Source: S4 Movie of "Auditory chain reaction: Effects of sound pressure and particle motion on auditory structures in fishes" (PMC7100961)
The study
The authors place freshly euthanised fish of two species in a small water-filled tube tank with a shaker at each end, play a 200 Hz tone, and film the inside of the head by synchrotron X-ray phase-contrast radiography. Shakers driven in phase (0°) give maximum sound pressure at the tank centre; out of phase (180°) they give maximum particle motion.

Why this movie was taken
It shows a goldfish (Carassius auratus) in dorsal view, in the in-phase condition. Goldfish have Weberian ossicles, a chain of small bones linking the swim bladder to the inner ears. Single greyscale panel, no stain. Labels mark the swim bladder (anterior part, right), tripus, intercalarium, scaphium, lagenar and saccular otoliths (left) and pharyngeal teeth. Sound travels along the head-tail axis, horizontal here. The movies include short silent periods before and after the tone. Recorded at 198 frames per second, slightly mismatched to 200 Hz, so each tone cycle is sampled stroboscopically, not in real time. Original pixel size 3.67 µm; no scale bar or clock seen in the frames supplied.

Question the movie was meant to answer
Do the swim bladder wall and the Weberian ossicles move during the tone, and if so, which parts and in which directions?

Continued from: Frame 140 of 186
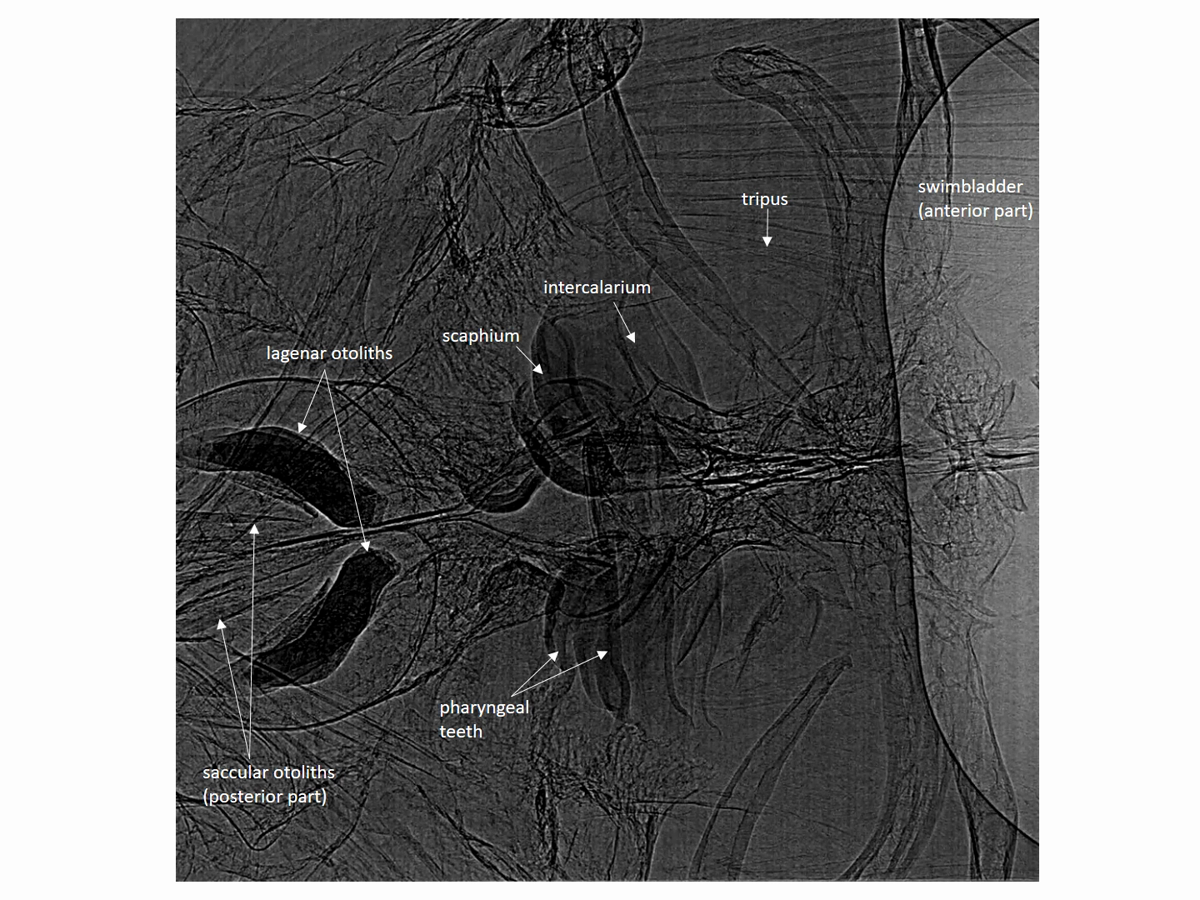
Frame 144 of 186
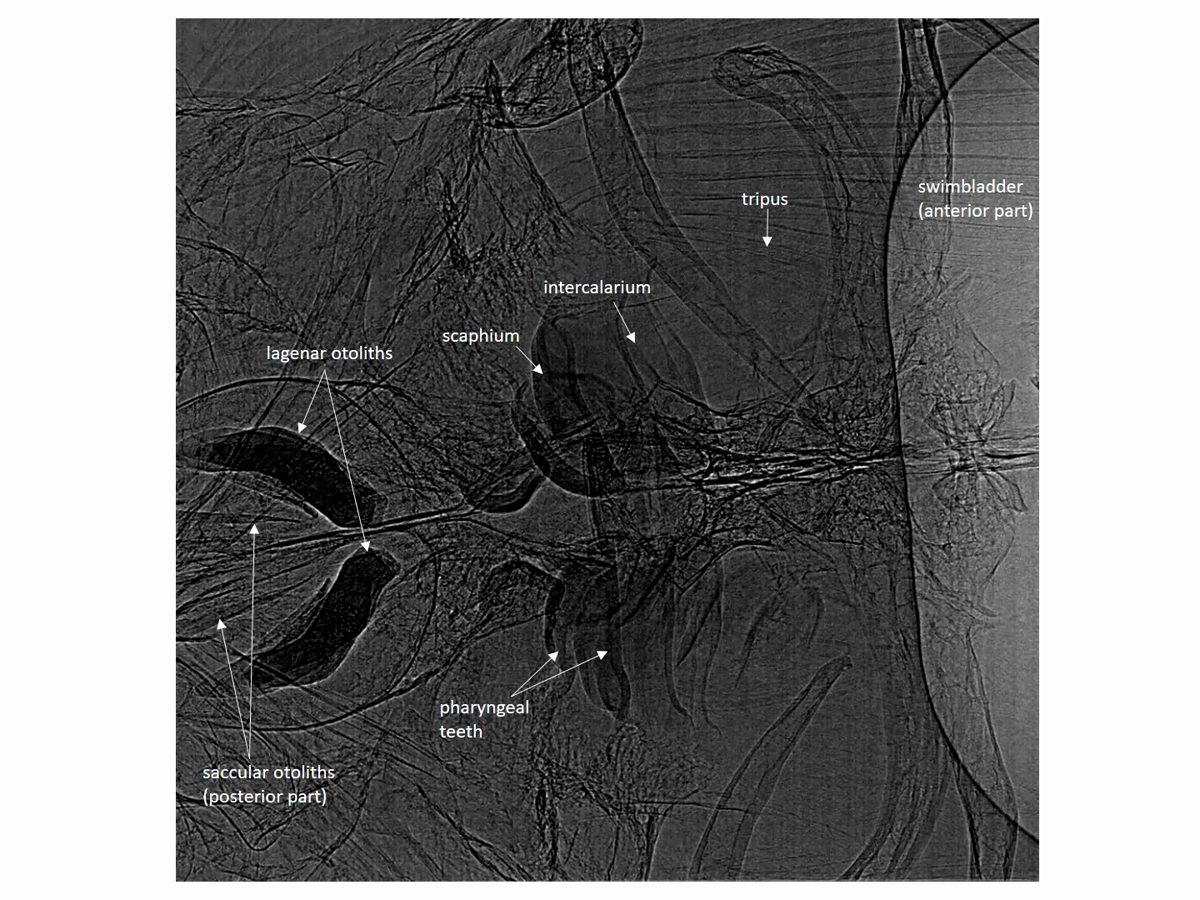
The anterior swim bladder shrinks again, most likely because rising pressure has begun to squeeze its gas after the low-pressure turn. Its front wall beside the tripus barely moves at first, then draws tailward with growing speed by rather more than half a wall thickness, ending just past the middle of its swing. The opposite flank also draws in, while the midline crossing and lagenar otoliths nearly stay put, as expected for a volume change.

The labelled scaphium swings outward from the midline, the shift that coupling predicts during shrinkage. Both it and its counterpart lose sharpness at the end, probably because they are caught moving fastest. The hind part of the tripus draws tailward and toward the midline, and the intercalarium swings back outward, so all three ossicles follow the wall.

The wall passes mid-swing about 15 frames after its last tailward passage, which supports the cycle. A pause followed by faster motion is what a smooth vibration does when leaving its turning point.

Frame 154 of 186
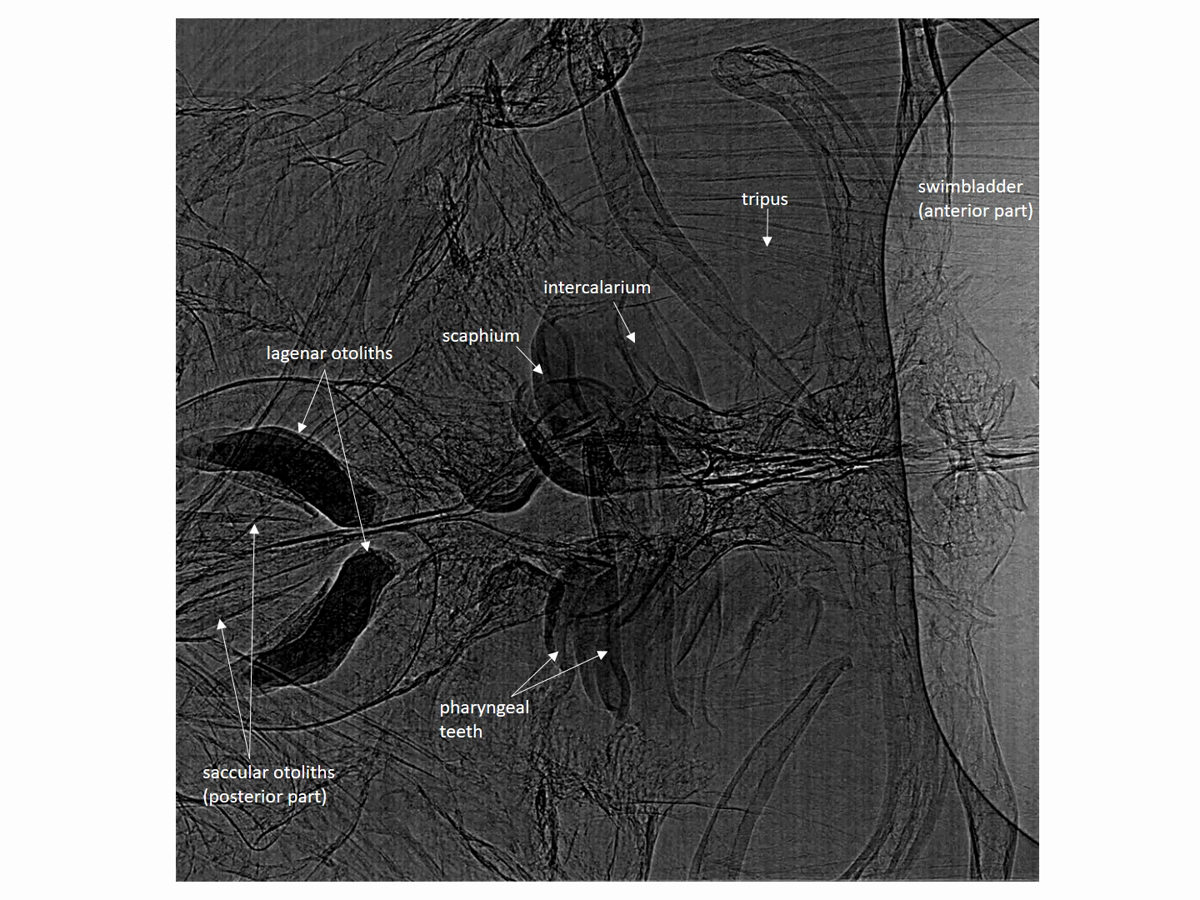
The anterior swim bladder completes one squeeze and swells again, most likely because pressure peaks and then falls, letting the compressed gas re-expand. Its front wall beside the tripus continues tailward to a limit near frames 147 to 148, then moves steadily headward and ends at the swollen limit, a full swing of about one wall thickness. The midline crossing and the lagenar otoliths hardly move, so the flank moves relative to the skeleton rather than with the whole head.

The scaphium swings out and then back in, ending nearer the midline, and its counterpart mirrors it. The pharyngeal teeth stay put. The tripus hinges as its place in the chain requires: its hind part goes tailward and inward with the squeeze, then headward and outward with the swelling, and the intercalarium swings between it and the scaphium. Transmission from the bladder through the tripodes is therefore visible, not only inferred.

Swollen states near frames 109, 124, 140 and now 154 fit a cycle of about 15 frames. Still lagenar otoliths do not mean the ear is unstimulated, since fluid motion near the saccules is invisible here.

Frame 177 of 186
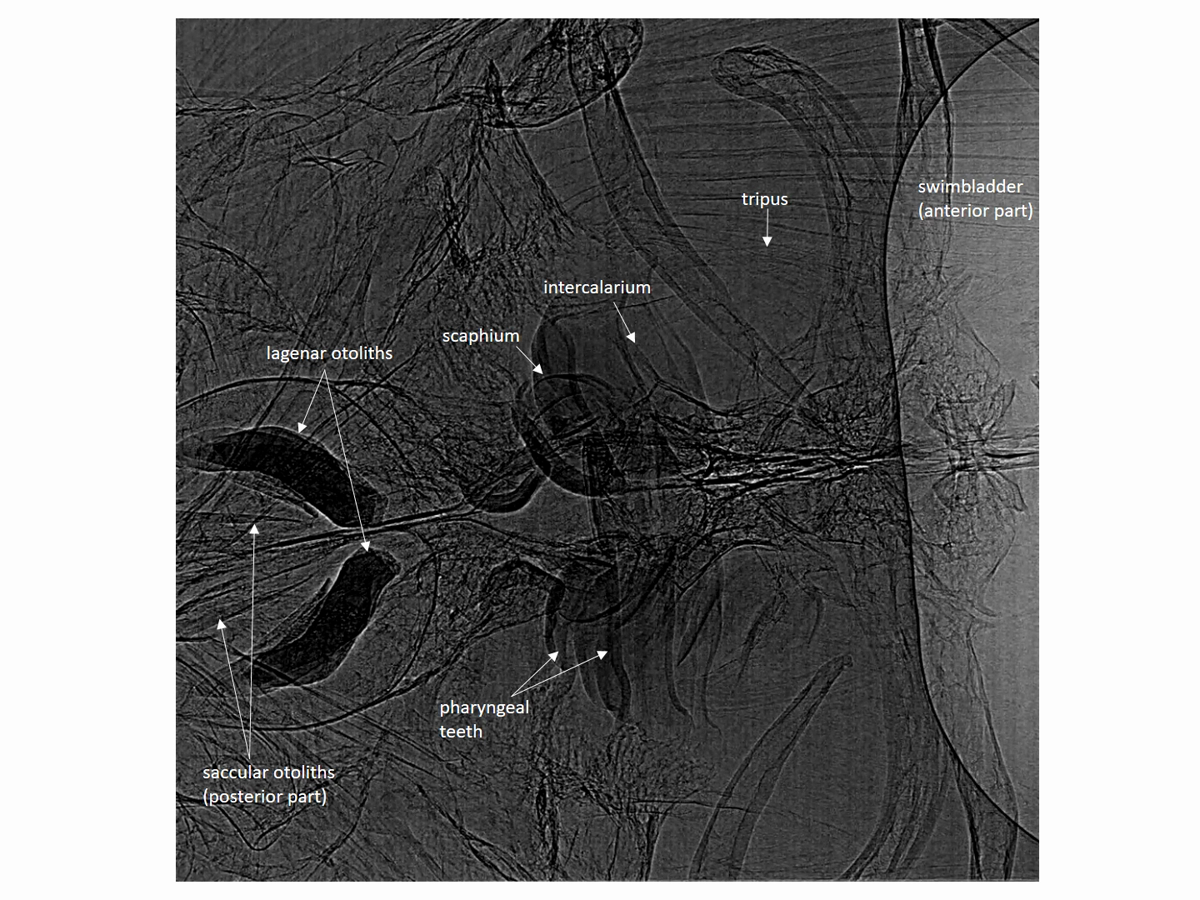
The anterior swim bladder makes its last squeeze and then stops, most likely because the tone ends. Its wall beside the tripus leaves the swollen state, reaches its tailward limit near frame 163, turns headward, and from about frame 167 stays fixed near the middle of its former swing. The opposite flank stops in the same way. A wall driven on would have reached its headward limit near frame 170, so this is rest, not another compressed state.

The ossicles stop with it. The scaphium swings away from the midline during the squeeze, starts back, and then settles between its inner and outer limits, with its outline sharp again. Its counterpart does the same, and the hind part of the tripus and the intercalarium also fall still midway. Stopping together is what a passively driven chain should do.

The wall rests slightly tailward of its position in the lead-in, by about the small drift of the whole head, so the bladder has most likely returned to its original resting volume.

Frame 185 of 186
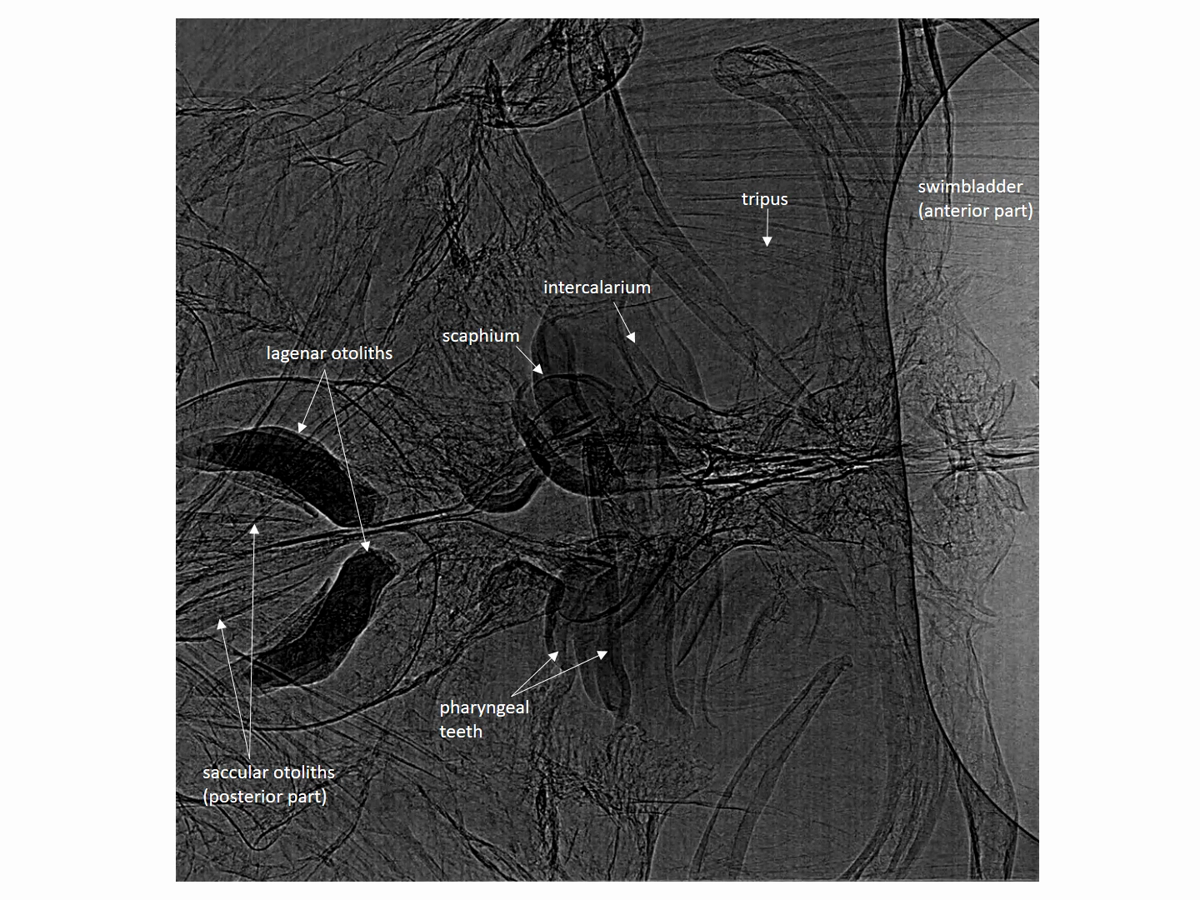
The hearing chain remains at rest, most likely because the tone has ended and no pressure swing drives the anterior swim bladder. Its front wall holds its position on both flanks and at the midline crossing throughout these eight frames, in the middle of its former range. A continuing 15-frame cycle would have carried it through more than half a swing.

The scaphium, its counterpart, the intercalarium and the tripus also show no shift, and the scaphial outlines stay crisp. Ossicles and bladder lie still together, as passive coupling predicts, and a dead fish adds no motion of its own.

Across the movie, the bladder flanks move headward as the gas swells and tailward as it shrinks. The scaphia and intercalaria swing toward the midline with swelling and away with shrinkage. The hind parts of the tripodes move the opposite way, outward with swelling and inward with shrinkage, as a lever pivoting at the vertebral column would. Only a vibration too small to see could remain.

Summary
The goldfish turns sound pressure into ossicle motion because the gas in its anterior swim bladder is compressible. In otophysans generally, the tripodes carry wall movement through the intercalaria to the scaphia, which displace fluid toward the saccules. Here the chain was still through frame 16, vibrated from frame 17, and was still again from about 167 to the end. Throughout the tone the bladder's flanks moved headward as the gas swelled and tailward as it shrank, over about one wall thickness, while the midline crossing moved about a quarter as far. The lagenar otoliths shared only a small sway of the whole head. Swollen states near frames 17, 32, 48, 63, 79, 94, 109, 124, 140 and 155 give a steady cycle of about 15.3 frames, with nearly ten cycles in all. This would fit the 2 Hz beat between tone and camera if the movie plays at about 30 frames per second, with recorded frames skipped. In every cycle the scaphia swung toward the midline with swelling and away with shrinkage, and the intercalaria and tripodes swung with them. The fish was dead, so this is passive mechanics.

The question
Answered for this condition. The bladder wall moves during the tone: compare frame 132, where the flank beside the tripus is drawn in, with frame 140, where it bulges headward. All three labelled ossicles move too, in step with the wall. The scaphium and its counterpart lie nearest the midline at 140, farthest from it at 132, and between the two at rest in frames 1 and 185. The intercalarium swings toward the midline with swelling. The hind part of the tripus moves headward and away from the midline with swelling; its front end, seen less clearly, goes the other way, as in a lever pivoting at the vertebral column. The pressure phase is inferred from bladder size. Without the out-of-phase condition this movie cannot show that pressure rather than particle motion drives the chain, although in a glass catfish the ossicles' visible motion disappeared out of phase [PMC12439379].

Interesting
The scaphial outlines fade in mid-swing in both directions, as in frames 44 and 99, and are clearer near both turning points and crisp at rest, while neighbouring teeth stay clear. That pattern favours blur within the exposure over a tilt that changes edge contrast, though some tilt may add to it. Shorter exposures would test it.

The bladder flanks swing about four times as far as the midline crossing. Attachment to the vertebral column may direct volume change toward the tripodes. I am fairly sure of the pattern, though a projected edge and overlapping bone can hide local motion. Mapping wall motion by phase-resolved tomography, before and after cutting the attachment, would test it.

The scaphia swing roughly two to three times as far as the flank wall, and the hind part of the tripus also outdoes it, so in this projection the chain does not reduce displacement. A finite-element model of the zebrafish chain predicts the reverse, with displacement falling from tripus to scaphium, and links positive pressure to fluid flow into the sinus impar [PMC10777150]. Here the scaphia move inward as the bladder swells, which is not obviously the same. I am sure of the direction and the larger projected swing, but not of three-dimensional size or fluid flow. Tracking wall, tripus and scaphium in three dimensions across sound levels would give the lever ratio.

